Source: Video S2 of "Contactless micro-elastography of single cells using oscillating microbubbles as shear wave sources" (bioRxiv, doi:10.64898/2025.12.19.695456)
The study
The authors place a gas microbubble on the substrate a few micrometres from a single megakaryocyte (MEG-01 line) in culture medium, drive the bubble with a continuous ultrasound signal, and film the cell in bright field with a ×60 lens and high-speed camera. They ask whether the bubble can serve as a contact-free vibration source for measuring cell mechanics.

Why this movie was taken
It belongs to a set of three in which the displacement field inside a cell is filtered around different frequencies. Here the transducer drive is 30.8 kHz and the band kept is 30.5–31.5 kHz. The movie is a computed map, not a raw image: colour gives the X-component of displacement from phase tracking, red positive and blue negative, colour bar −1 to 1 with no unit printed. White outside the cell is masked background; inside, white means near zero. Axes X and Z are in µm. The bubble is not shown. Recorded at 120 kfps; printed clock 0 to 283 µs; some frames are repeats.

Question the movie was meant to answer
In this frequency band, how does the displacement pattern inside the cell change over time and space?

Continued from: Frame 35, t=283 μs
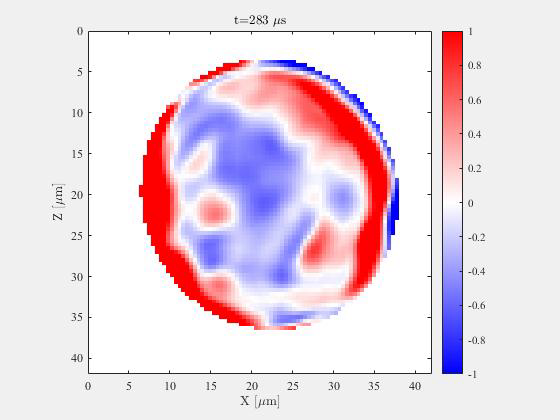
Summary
A MEG-01 megakaryoblast shaken by a nearby bubble responds as a passive viscoelastic body: cortex, cytoskeleton and nucleus store elastic energy, while viscous cytoplasm dissipates it. Each cycle lasts about 32 µs, too short for motors or actin remodelling to contribute.

Over 283 µs the cell made almost nine cycles. At 0 µs its central domain was displaced toward positive X and most of the periphery toward negative X. Most of the interior passed near rest at 8 µs, reversed by 17 µs and regained its starting pattern by 33 µs. The extremes at 0 and 83 µs are near mirror images, and the central border stayed near X = 26 µm. One fixed spatial pattern accounts for about 94% of the displayed variation. The longer recording, to 824 µs, keeps this layout.

Most tissue keeps within about 1–2 µs of the centre's rhythm or its exact opposite. Parts of the low-X interior lag the centre by about 1 µs, and small high-X patches are up to a quarter cycle off. Both cell margins swing several times beyond the printed scale, which makes them look further ahead or behind than they are.

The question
In time, the displacement alternates at about 30.8 kHz, as drive and filter require. In space, the centre and most of the periphery swing in antiphase about stable borders, shown best at 0, 17, 33 and 83 µs. No front is seen crossing the cell. In the study's maps of the same cell near 15 and 46 kHz, the pattern shifts or changes shape through each cycle, so the fixed layout belongs to this band.

A fixed layout has several possible causes. Reflected waves could form a standing pattern. Alternatively, viscous loss could stop shear waves from travelling, leaving the cell forced nearly in step; the authors favour such a viscous cutoff. Other work does not settle it: in rounded HeLa cells the cortex's loss modulus overtakes its storage modulus only above 40 kHz [PMC8131594]. Whole-cell or focus motion, read as X-displacement with a sign set by local image texture, is also conceivable.

The movie gives no secure wave speed, stiffness or true amplitude. The scale is unitless and clipped, and only X is shown. The study's text quotes a 14 µm cell diameter against about 31 µm on these axes, so lengths carry that doubt. So narrow a band cannot show build-up or decay, and bubble position and nucleus are not shown.

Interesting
1. The central domain keeps its border near X = 26 µm. It could be the nucleus moving against cytoplasm, or a resonance set by the cell boundary. Confidence: high for the stable border, low for the nucleus. Test: stain DNA, overlay it, and change drive frequency; a nuclear border should stay put, whereas a wave node should move.

2. Islands 3–5 µm across at low X, clearest near X = 15, Z = 22 µm, oppose the centre at both extremes. Nuclear lobes, granule clusters, interference or tracking error could cause them. Confidence: high that they recur, low on cause. Test: label organelles, move the bubble, and track a uniform gel and an unshaken cell as controls.

3. Parts of the low-X interior lag the centre by about 1 µs, keeping more displacement at 283 µs, although the island near Z = 16 µm runs slightly early. Viscous loss or a weak travelling component could cause this. Confidence: moderate for the lag, low on cause. Test: map unclipped amplitude and phase in both axes across several cells, then disrupt actin with latrunculin. In HeLa cells latrunculin lowered the storage–loss crossover to about 10.5 kHz [PMC8131594], so a viscous lag should change.

